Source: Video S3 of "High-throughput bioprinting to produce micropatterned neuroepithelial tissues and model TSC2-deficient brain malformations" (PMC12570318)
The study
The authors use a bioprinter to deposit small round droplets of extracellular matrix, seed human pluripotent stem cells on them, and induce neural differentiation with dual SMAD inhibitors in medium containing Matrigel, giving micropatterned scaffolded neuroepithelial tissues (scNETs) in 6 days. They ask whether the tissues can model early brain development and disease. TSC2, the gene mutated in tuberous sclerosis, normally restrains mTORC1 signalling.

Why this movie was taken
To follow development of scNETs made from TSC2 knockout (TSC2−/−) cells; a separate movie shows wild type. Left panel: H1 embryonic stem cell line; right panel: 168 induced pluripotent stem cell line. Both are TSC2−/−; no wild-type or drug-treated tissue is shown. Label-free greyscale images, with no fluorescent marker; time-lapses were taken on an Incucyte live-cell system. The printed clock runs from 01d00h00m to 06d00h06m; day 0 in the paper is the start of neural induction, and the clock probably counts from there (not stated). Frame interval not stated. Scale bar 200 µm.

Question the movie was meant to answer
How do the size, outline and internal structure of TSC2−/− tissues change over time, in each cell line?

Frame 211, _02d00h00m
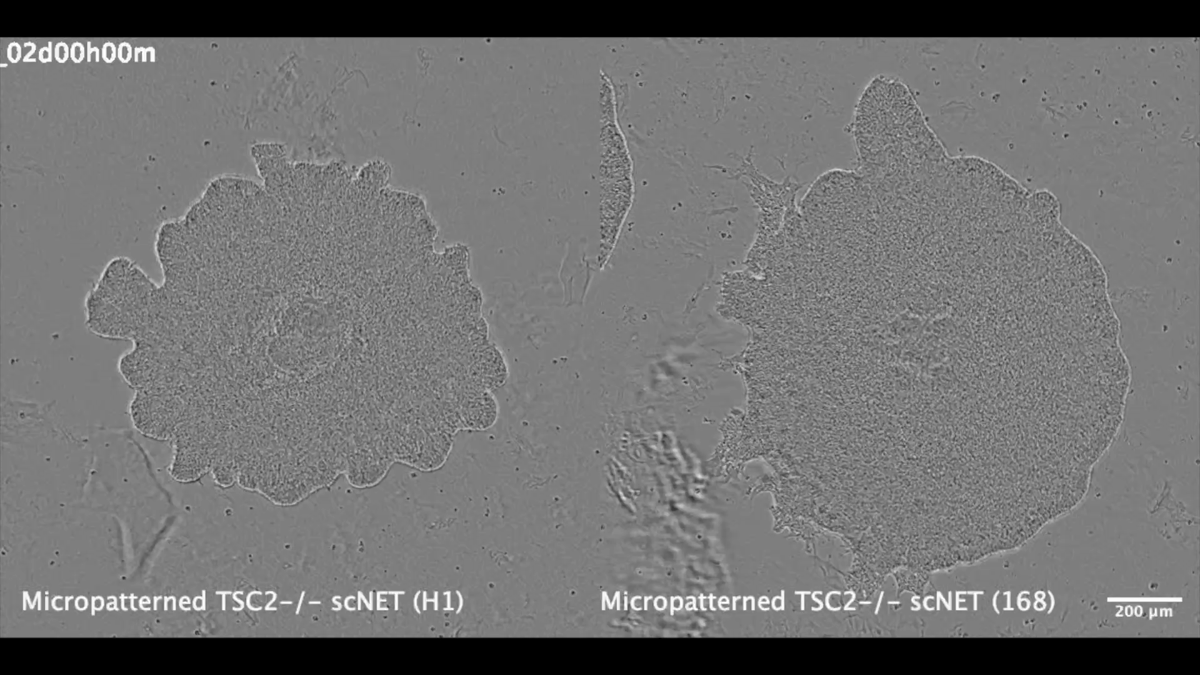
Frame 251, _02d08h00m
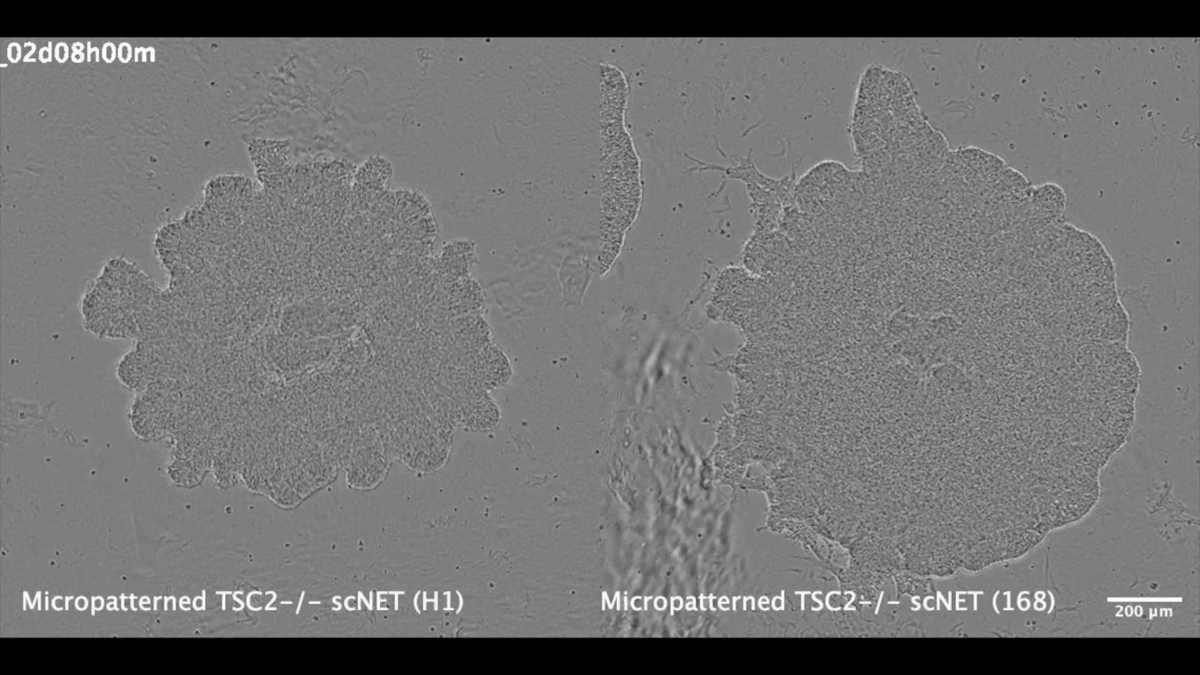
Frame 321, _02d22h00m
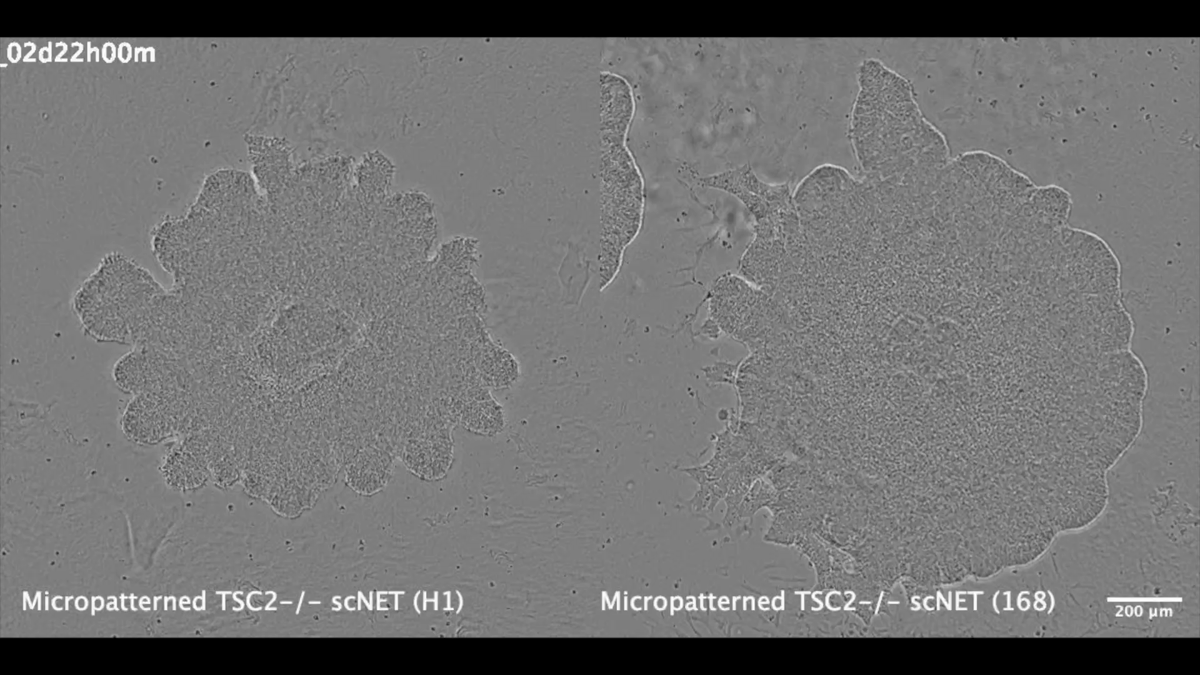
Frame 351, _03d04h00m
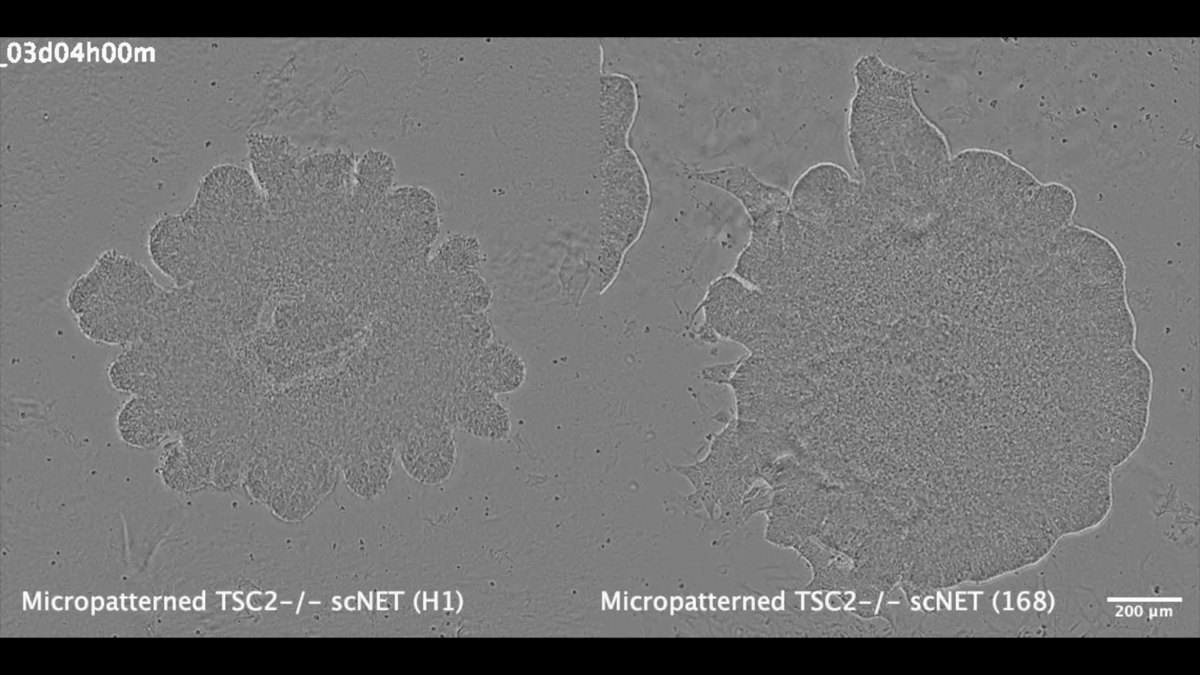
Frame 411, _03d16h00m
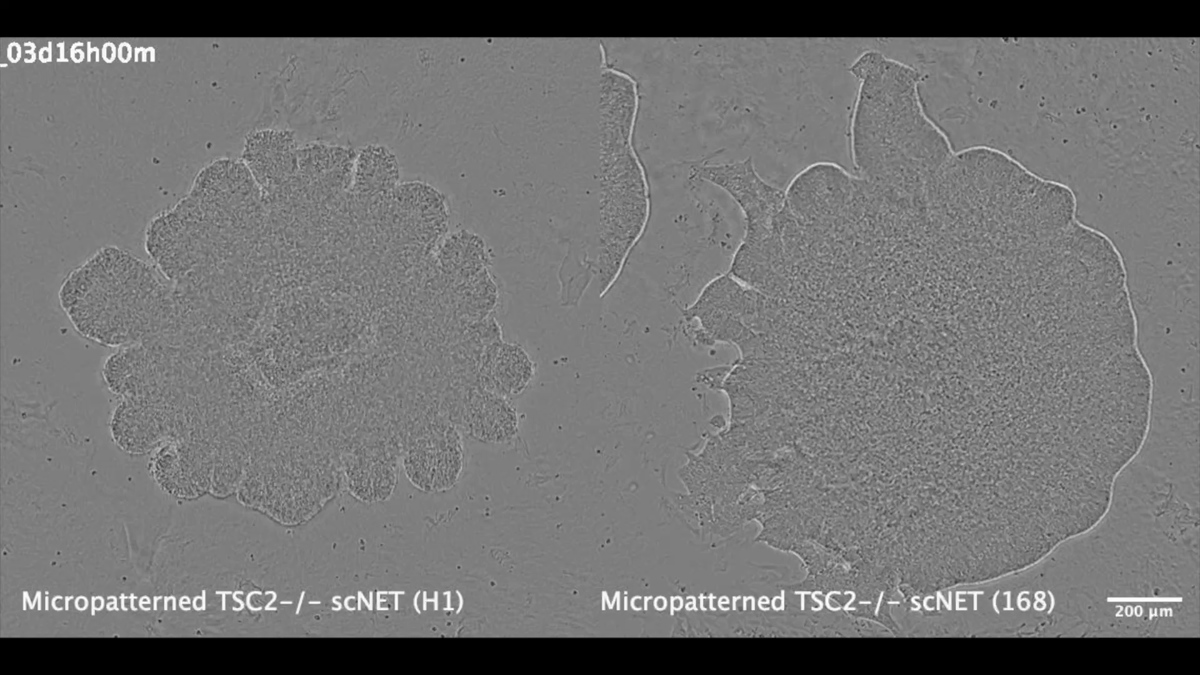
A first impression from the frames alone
The shared contraction grows with tissue age in 168 while H1 responds weakly. Seen: 168 draws in by about 16 µm (01d23h), 35 µm (03d23h) and 45 µm (05d00h-01h), and the last takes longer to reverse. H1 shows no clear pulling-in at the first event, about 10 µm at the second and almost none at the third. Inference: if the triggers are equivalent, 168 gains contractility or loses edge anchorage as it matures, whereas H1 becomes better anchored, most clearly after its edge turns spiky. Unequal stimuli or different wells could also explain this.

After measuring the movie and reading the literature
Shared disturbance makes one mutant tissue pull back
Lab-grown brain-like tissues drew in slightly at the same incubator times whatever their age, but one TSC2-mutant tissue drew in several times further and took longer to recover each time; the trigger was probably dish handling, and why that one tissue over-reacted is untested.

The tests that would settle cause - a standardised stimulus on replicate wells and a force or adhesion assay - cannot be run from these movies. What follows counts one main tissue per condition.

In the TSC2-/- 168 tissue the smooth right and upper-right margin drew in at 3 of 3 events and then spread out again: 17 µm at 47 h, 27 µm at 95 h, and 32 growing to 48 µm at 120-121 h, or 3.5, 5.2 and 8.0% of the radius. Recovery took about 2-3, 4 and 5-7 h. In its first hour event 3 is no clearer than event 2; the difference comes from a second hour of retreat. The ragged left side shows no consistent retreat. The TSC2-/- H1 tissue moved 5, 7 and 1 µm. The reader's trend stands, but H1 did respond at event 1, and the 168 field jumped 21 µm at that same hour, so raw distances there are unsafe. Overlays with debris in register confirm real edge movement.

The wild-type movie has the same irregular time stamps one day earlier, implying one imaging run. That predicts wild-type dips 24 h earlier on their own clock. Of 25 offsets tested, 24 h gave the strongest inward wild-type movement: 4-8 µm at events 2 and 3. Tissues of different age dipping together point to an external trigger. Against this, neither wild-type tissue dipped at the matched event 1. Medium changes every two days fit 47 and 95 h but not the knockout's 120 h or the wild type's 71 h, and the wild type hardly moved at its own 48 h. Plate movement alone is insufficient: jumps at 70 and 117 h brought no retreat.

Why the 168 knockout reacts most is untested. It exceeds wild-type 168 (1.1-1.5%), but the H1 knockout does not exceed wild-type H1, so TSC2 loss fits only 1 of 2 line pairs. The cropped neighbour in the same well also retreated strongly at event 3, so a stronger local stimulus is nearly as likely as greater tension or weaker attachment. Anchorage by H1's spiky edge is poorly supported, since smooth H1 and smooth wild-type tissues were also weak. Age, dose and repetition cannot be separated.

The searched text, Figs 1, 3 and 4, and Figs S2-S4 show daily stills and end-point areas, and no retreat. The nearest opened paper links TSC2 loss to stress fibres in fibroblasts. I read this as a handling response, exaggerated in one well.

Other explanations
1. Stronger or different stimulus in that well (about 45%). For: field jumps in the 168 panel are absent from H1, so probably different vessels; the neighbour in the same well reacts strongly at event 3; 120 h is off schedule. Against: edge retreats for a second hour at event 3. Not excluded.
2. Drift, focus or halo artefact (<3%). Excluded by drift correction, three thresholds and overlays.
3. H1 held by its late spiky edge (about 15%). For: H1 knockout nearly still at 120 h, when spiky. Against: equally weak at 47 and 95 h with smooth lobes; smooth wild-type tissues also weak at the matched 120 h.
4. Size scaling: not the whole cause, since fractional shortening also rises 3.5, 5.2, 8.0%.
5. TSC2 loss raises contractility in general (about 10-15%). For: 168 knockout (3.5% at day 2) exceeds 168 wild type (1.1-1.5% at days 3-4). Against: H1 knockout (1.2, 1.2, 0.3%) does not exceed H1 wild type (1.4, 0.7%). 1 of 2 line pairs, one tissue each.
6. Priming by earlier events instead of age: not separable.

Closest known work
Nearest opened: PMC4216017 (passages). Tsc2-/- mouse fibroblasts are rounded with abundant stress fibres, and it cites earlier work linking TSC2 loss to RhoA activation. Same: TSC2 loss and contractile actin. Differs: single fibroblasts, no transient retreat, no age series; our H1 pair does not fit. What is left as new: a transient, growing edge retreat in one TSC2-/- 168 tissue at times shared with other tissues.
Not opened, abstract openings only: PMC3552859 (TSC1, Rho GTPases and actin), PMC8517024 (Plexin-B2, contractility and adhesion in human ES and neural progenitor cells), PMC7927627 (micropatterned human neuroepithelium with folding).
Searches on contraction after medium change, temperature or shear found no match. That handling can transiently contract cultured epithelia is general bench knowledge, not checked in a paper.

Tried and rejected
Mask area: too noisy for 168 (label, crop, ragged left). First drift estimate at 70 h was wrong and made a false retreat; replaced after patch checks. Plate movement alone as trigger: rejected (70 and 117 h). 66 h one-hour dip of 8 µm in 168: reversed next hour, not counted, but shows fluctuations reach the size of the small wild-type dips. Wild-type H1 also moves inward at its 46 and 48 h with similar edge fraction, so single H1 dips are near noise; the pair 25 h apart at 71 and 96 h still ranks 1 of 77. The phrase 'whole-margin recoil' was withdrawn, since left-side angles do not show it. Interior strain maps: too few matches. PMC2172598 not available.

